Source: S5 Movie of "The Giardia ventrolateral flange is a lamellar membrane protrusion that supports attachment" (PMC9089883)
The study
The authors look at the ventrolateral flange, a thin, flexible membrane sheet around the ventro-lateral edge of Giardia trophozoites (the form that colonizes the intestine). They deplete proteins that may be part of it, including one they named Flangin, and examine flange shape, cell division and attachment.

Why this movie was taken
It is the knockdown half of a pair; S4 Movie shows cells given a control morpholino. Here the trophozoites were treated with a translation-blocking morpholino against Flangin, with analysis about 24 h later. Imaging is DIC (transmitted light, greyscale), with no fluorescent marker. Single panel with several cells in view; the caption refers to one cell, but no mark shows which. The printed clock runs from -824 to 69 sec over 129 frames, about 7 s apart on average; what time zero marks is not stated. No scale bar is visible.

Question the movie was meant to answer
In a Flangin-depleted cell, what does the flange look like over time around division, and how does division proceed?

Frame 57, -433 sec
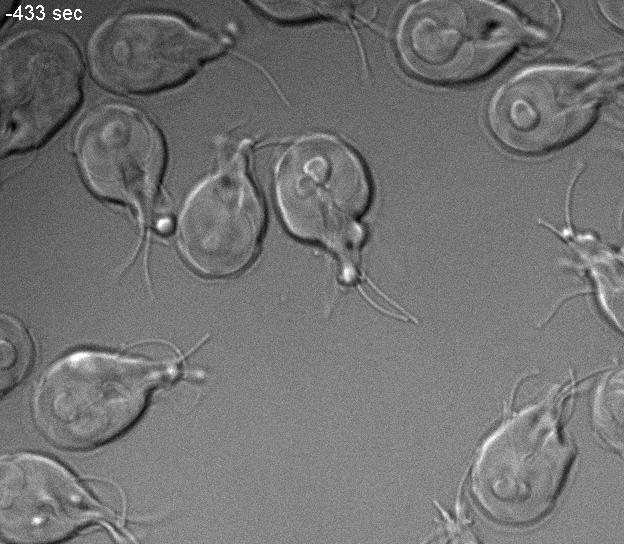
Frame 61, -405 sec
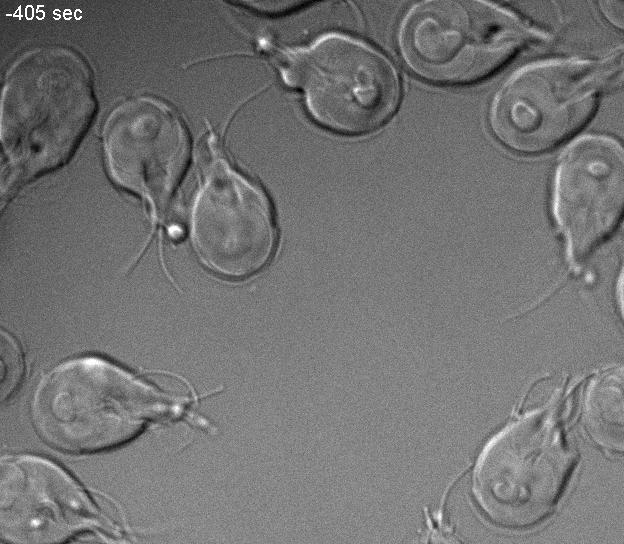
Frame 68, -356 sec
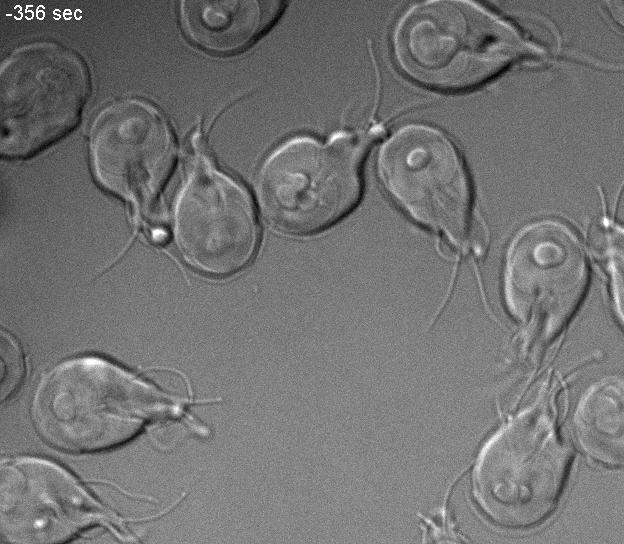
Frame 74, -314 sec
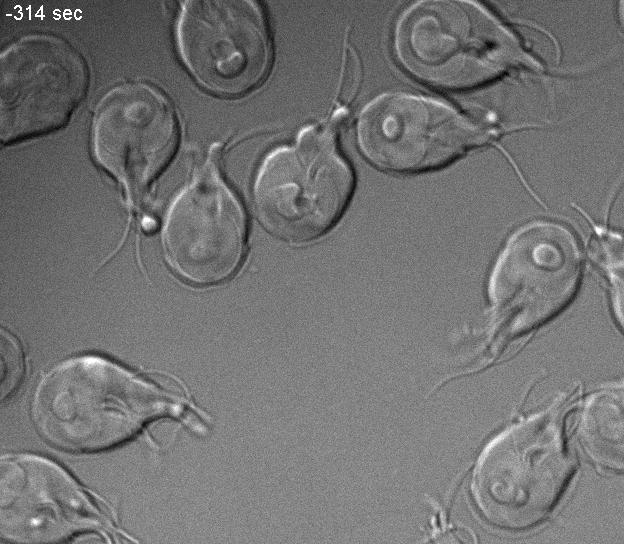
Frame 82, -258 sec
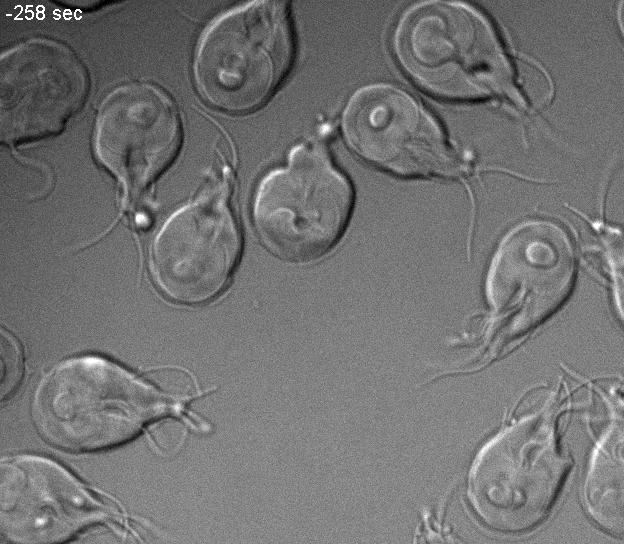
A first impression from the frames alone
Turning in one fixed sense begins about 7 min before cleavage and is opposite to a neighbour's curve. Seen: from about -433 sec the tail points down, left, up, then upper right. From -251 sec it makes nearly four more turns in the same clockwise sense as viewed, so the bias predates the obvious spin. Between -370 and -356 sec the newcomer's heading appears to curl the other way, counterclockwise. Known: Giardia's disc is a chiral spiral and its flagella are of different generations. Inference: the dividing cell may have changed the balance of its flagella (new or reassigned axonemes), or its opening disc may slip more easily in one sense. The control dividing cell is described as only swinging back and forth. This could be a motile signature of late mitosis, or an effect of Flangin loss.

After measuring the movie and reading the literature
One dividing Giardia pirouettes before it splits
A flange-protein-depleted Giardia cell spun about 3.7 turns clockwise on the glass in the four minutes before it divided, but it was the only one of four dividing cells to do so, its earlier turn was a separate episode, and a non-dividing control cell also made a full clockwise turn, so no fixed-handed division signature is shown.

First, what speaks against a signature: only 1 of 4 dividing cells spins, and disc and flagella were not imaged in it, so cause is untested.

Giardia trophozoites hold the glass with a ventral disc and move with eight flagella. In S5 Movie a Flangin-depleted cell about to divide turns on the spot. The first reader saw one clockwise bias from about seven minutes before cleavage, opposite to a neighbour, and suggested a late-mitotic signature or an effect of Flangin loss.

The turning is real. Matching rotated templates frame by frame gives a clear heading until just before the furrow. The cell is still for six minutes, then turns +235 deg clockwise from -447 to -349 s, starting as a swimmer arrives beside it. It drifts 45 deg the other way until -265 s. From -251 to -42 s it makes 3.7 clockwise turns, 30 of 30 steps in one sense, and stops about 40 s before cleaving. 'Nearly four turns' is right; one continuous bias is not. The newcomer's opposite curl cannot be settled, because two similar cells cross between samples. Two clearer non-dividing cells in this field turn in opposite senses.

The other movies weaken the interpretation. The control divider in S4 only swings, net +30 deg. Dividers in S6 and S7 stay within 20 deg for about two minutes, although their mutant stabilises the flange. A control S4 cell that does not divide during the film makes a full clockwise turn over seven minutes, and a non-dividing S7 cell turns 220 deg counterclockwise. These cells were picked because they moved, so they show possibility, not frequency. Turning requires neither division nor Flangin loss. The speed and persistence of the last episode remain unusual, in one cell.

The best account is ordinary flagella-driven pivoting, set off by a jostle and later eased by a loosening disc; both links are inference. The disc breaks down in late mitosis (S4 Fig), and anterior flagella are proposed to drive rotation. A knockdown effect is not excluded: Flangin is reduced about 70% and knockdown cells slide faster under flow. But they attach normally without flow and widen the flange in mitosis.

I found no mention of the spin in the passages or seven figures opened, nor in the papers I could open. Two likely older papers were not reachable. With 7 s sampling and possible albendazole pretreatment, this is an anecdote of a known kind of movement. Fast heading tracks of many dividers in both treatments would decide it.

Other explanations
(1) Late-mitosis motile signature (reassigned flagella or an opening chiral disc), about 12%. For: the sustained spin is in the divider, in its last four minutes; flagella are reassigned asymmetrically in mitosis. Against: 3 of 4 dividers do not spin. Control divider S4 swings 119-45-165-105-150 deg, net +30 (15 deg angle grid, some scores below 0.6); S7 and S6 stay within 10 and 20 deg over about 2 min before cleavage. S6/S7 express a dominant-negative that stabilises the flange, so they are imperfect controls.
(2) Flangin loss weakens grip, about 12%. For: only the knockdown divider spins; knockdown cells slide faster under flow (Fig 7); Flangin is reduced about 70% (S5 Fig); interphase flange is narrower (Fig 2B). Against: unchallenged attachment is near normal (14.8% vs 13.7% unattached, S7 Fig); mitotic knockdown cells still widen the flange (Fig 4B; Fig 2C); a control cell turns too. n = 1 against 1, so not excluded.
(3) Contact, agarose or flow alone sets the sense, about 8%. For: slowing at one heading. Against: turning continues in a gap without a touching neighbour (frames 93-103).
(4) Aliasing or display artefact, below 3%: increments are graded and neighbours stay put.

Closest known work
Nearest opened: PMC3150270 (passages): stages of attachment, skimming, and the proposal that anterior flagella drive rotational movement. Same: surface rotation by flagella. Differs: passages read do not report spin or its sense in dividing cells. What is left as new is one example of a sustained same-sense pivot just before cleavage.
PMC4931700 (passages): flagella retained, duplicated and reassigned in mitosis; parental disc lost late. A possible source of imbalance; no motility data in passages read.
PMC8011197 (passages): summarises flagella-mediated tension in cytokinesis; no pre-cleavage turning in passages read.
PMC9089883 (source): mitotic attachment and disc breakdown; no spin found.
Two earlier papers searched by title, on flagella-driven cytokinesis and on high-speed imaging of swimming, did not come up and were not read. They could contain the behaviour.

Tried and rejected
One continuous bias from -433 s: rejected, stall with -45 deg drift. Newcomer as opposite-sense control: ambiguous, replaced by the crescent cell; its automatic track from frame 68 had low scores (about 0.55) and was not used. Turning specific to division or knockdown: rejected by the control non-dividing cell. First S4-divider track jumped 180 deg with two templates; five templates fixed it. First summary script failed in a check and was rerun as a check.

